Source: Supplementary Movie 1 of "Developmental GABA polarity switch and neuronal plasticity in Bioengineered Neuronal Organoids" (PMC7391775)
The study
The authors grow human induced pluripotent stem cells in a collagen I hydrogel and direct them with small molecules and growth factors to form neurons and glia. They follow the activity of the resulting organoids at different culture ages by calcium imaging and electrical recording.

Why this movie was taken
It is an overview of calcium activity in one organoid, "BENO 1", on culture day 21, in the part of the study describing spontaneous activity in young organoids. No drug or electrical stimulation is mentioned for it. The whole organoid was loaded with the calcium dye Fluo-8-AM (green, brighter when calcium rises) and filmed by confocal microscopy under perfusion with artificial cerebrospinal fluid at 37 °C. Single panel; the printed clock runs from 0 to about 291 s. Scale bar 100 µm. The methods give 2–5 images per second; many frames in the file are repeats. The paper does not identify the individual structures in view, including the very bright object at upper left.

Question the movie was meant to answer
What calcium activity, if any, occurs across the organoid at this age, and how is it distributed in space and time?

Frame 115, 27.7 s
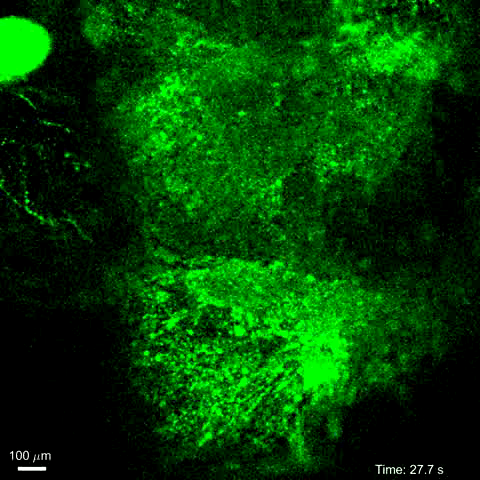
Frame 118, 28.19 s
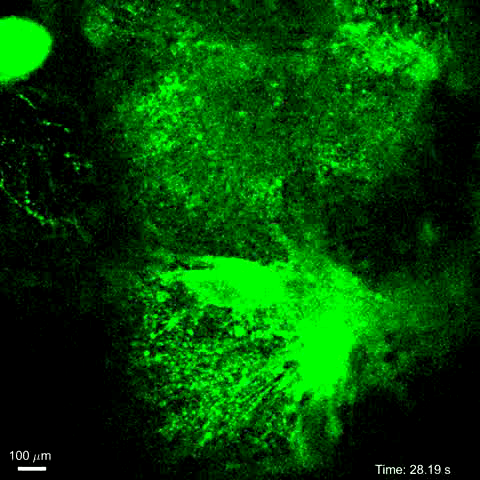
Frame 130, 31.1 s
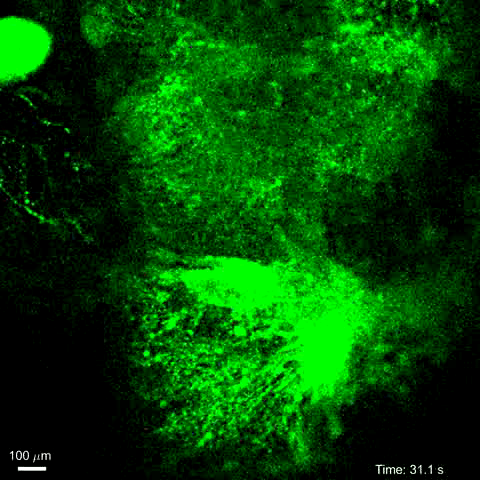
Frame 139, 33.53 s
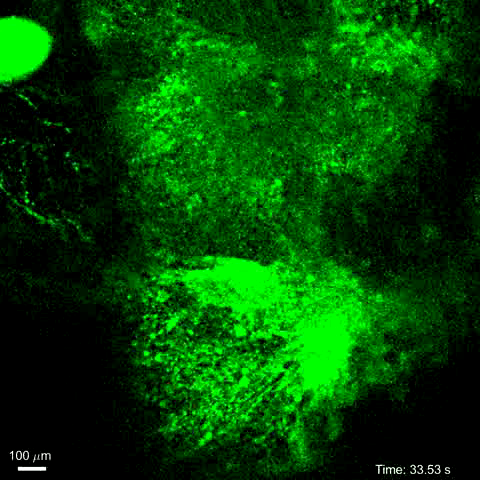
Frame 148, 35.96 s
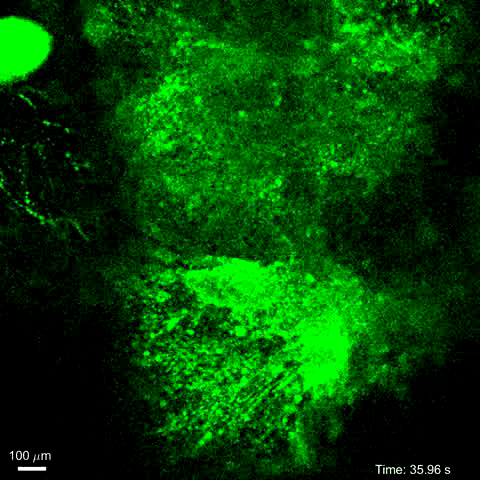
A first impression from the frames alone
Two distant groups share both bursts, but only the first has a resolved upper-cluster lead. Frames and notes: in burst 1 the far upper cluster starts to rise at about 26.7 s while the patch is quiet. The patch rises at 27.7 s and the lens at 28.2 s. In burst 2 the patch appears at 122.0 s, and the upper cluster and lens one image later, with no early upper lead. The burst 1 lead spans about two images, so scan order within one image is unlikely to produce it. Inference: the network may be ignited from more than one place, or both groups may follow an input outside the focal plane. The band between them shows no travelling signal, so the route is unseen. The authors' 'partial GDP-like events' label covers shared bursts; what seems worth following is the variable lead across a millimetre.

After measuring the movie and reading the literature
Early build-up precedes one of two bursts
In one 21-day human neuronal organoid, two cell groups about 1.1 mm apart joined both recorded calcium bursts; the far group began to brighten about a second ahead in one of the two bursts, with no such early start seen in the other.

The limits come first. This is one organoid with two bursts; the other two movies show no resolved change of lead (0 of 2), and the deciding tests (many bursts, known line timing, cutting or silencing a group) cannot be run on these files.

Young human neuronal organoids show rare, large calcium events that the authors liken to giant depolarizing potentials. Here there are two, near 28 s and 122 s. Both include an upper-right cluster and a lower territory about 1.1 mm away.

The reader's main observation holds. Before burst 1 the upper core climbs through 17%, 29% and 69% of peak while the patch stays flat for the first two images. At those two images, 2 and then 4 of 10 upper tiles are active against 0 of 91 lower tiles, and no pair among 455 quiet image pairs looks like it. Before burst 2 the upper cluster is flat (0 of 11 tiles at frame 503) and rises in one step.

Several measurements pull the other way. At half-peak the lead is only 0.50 s, about one image, so the one-second lead is a faint foot. In 35 of 200 shifted regions the order reverses, through a one-image patch blip at frame 107. And the microscope scans line by line: Movie 3 has flat horizontal onset fronts, as a top-down scan would give. If Movie 1 was scanned likewise, which is inferred, the burst 1 lead survives but burst 2 is unresolved, and the upper cluster may even be slightly first in both. A swap of leaders is therefore not shown.

The gap is not silent either. Tissue along the right image edge and a right arm respond and are already active when the patch starts in burst 2, so a route or a shared source may lie at the edge of the field. A mid-upper cluster fired about 5 s before burst 2, perhaps by chance.

The most I would claim is coupled groups with early build-up that varies from burst to burst (about 0.45). A moving ignition site (0.2) and an unseen common driver (0.2) stay open. Coupling, route and cell type are untested.

The paper plots shared events of distant groups (Fig. 4b) and conditional spread (Supplementary Fig. 6c), without onset order in what I read. The nearest known result is two connected human organoids that alternate in starting bursts; alternating zones and varying cluster sequences are known in flat cultures. What is left as new is a slow foot in one early organoid, seen in 1 of 2 bursts.

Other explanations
1. Ignition site truly differs between bursts (about 0.2): needs a burst that starts outside the upper cluster; 0 of 2 shown, because scan timing leaves burst 2 unresolved. The mid-upper event and the right edge are candidates only.
2. Common driver outside the plane or field (about 0.2): patch, right arm and right edge begin in the same image in burst 2, and the edge tissue is clipped by the field. The local upper foot in burst 1 is harder to explain this way. Not excluded.
3. Chance local upper event just before burst 1 (about 0.1): no isolated upper event in the rest of the movie, but isolated events elsewhere exist (1 large one, 5 s before burst 2; two such windows cover about 4% of the movie, post hoc).
4. Artefact (about 0.05 for the burst 1 foot): successive noise uncorrelated, foot lasts two images and is confined to one cluster, unsaturated patch-foot region is quiet. Line scanning is, however, enough for the 'patch before upper' order in burst 2 and for much of Movie 3's order.
Slow glial wave: not favoured, since the lower territory goes from 15 of 91 to 91 of 91 tiles active within one image; cell type is not shown.

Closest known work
Nearest: PMC11006899 (opened): two axon-connected human cerebral organoids frequently alternate in starting bursts, delay 100-200 ms, sometimes near-simultaneous. Same: distant human groups share bursts with varying lead, and there over many bursts. Differs: two joined organoids on electrodes. Left as new here: one slow foot of about 1 s (half-peak lead 0.5 s) inside a single d21 organoid, seen in 1 of 2 bursts.
PMC6554329 (opened): alternating burst initiation zones with about 150 ms build-up in flat cortical cultures. Same principle; faster, flat.
PMC4154651 (opened): clustered cultures by calcium imaging, activation sequence varies between bursts. Same; flat, faster imaging.
PMC10534818 (opened): 3D clusters with network bursts; no varying leader in the passages read.
PMC6739638 (opened): synchronous bursts in dissociated organoid networks, none in its intact 3D organoids.
PMC7835516 (abstract only): shifting burst focus in anaesthetised rat cortex.

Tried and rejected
Chance fluctuation (rejected: best of 455 quiet pairs 2.28 SD). Repeated or blended frames (rejected). Saturation hiding the patch (rejected). Movie 3 as a fixed bottom leader (rejected as a test: scan fronts). 'Patch leads upper in burst 2' (unresolved). 'Nothing travels between the groups' (corrected). A swap of leaders (not shown: 0 of 2 lower leads resolved). Brief dips at 102-103 s and 232-235 s, strongest at the top of the image, lie outside both bursts.

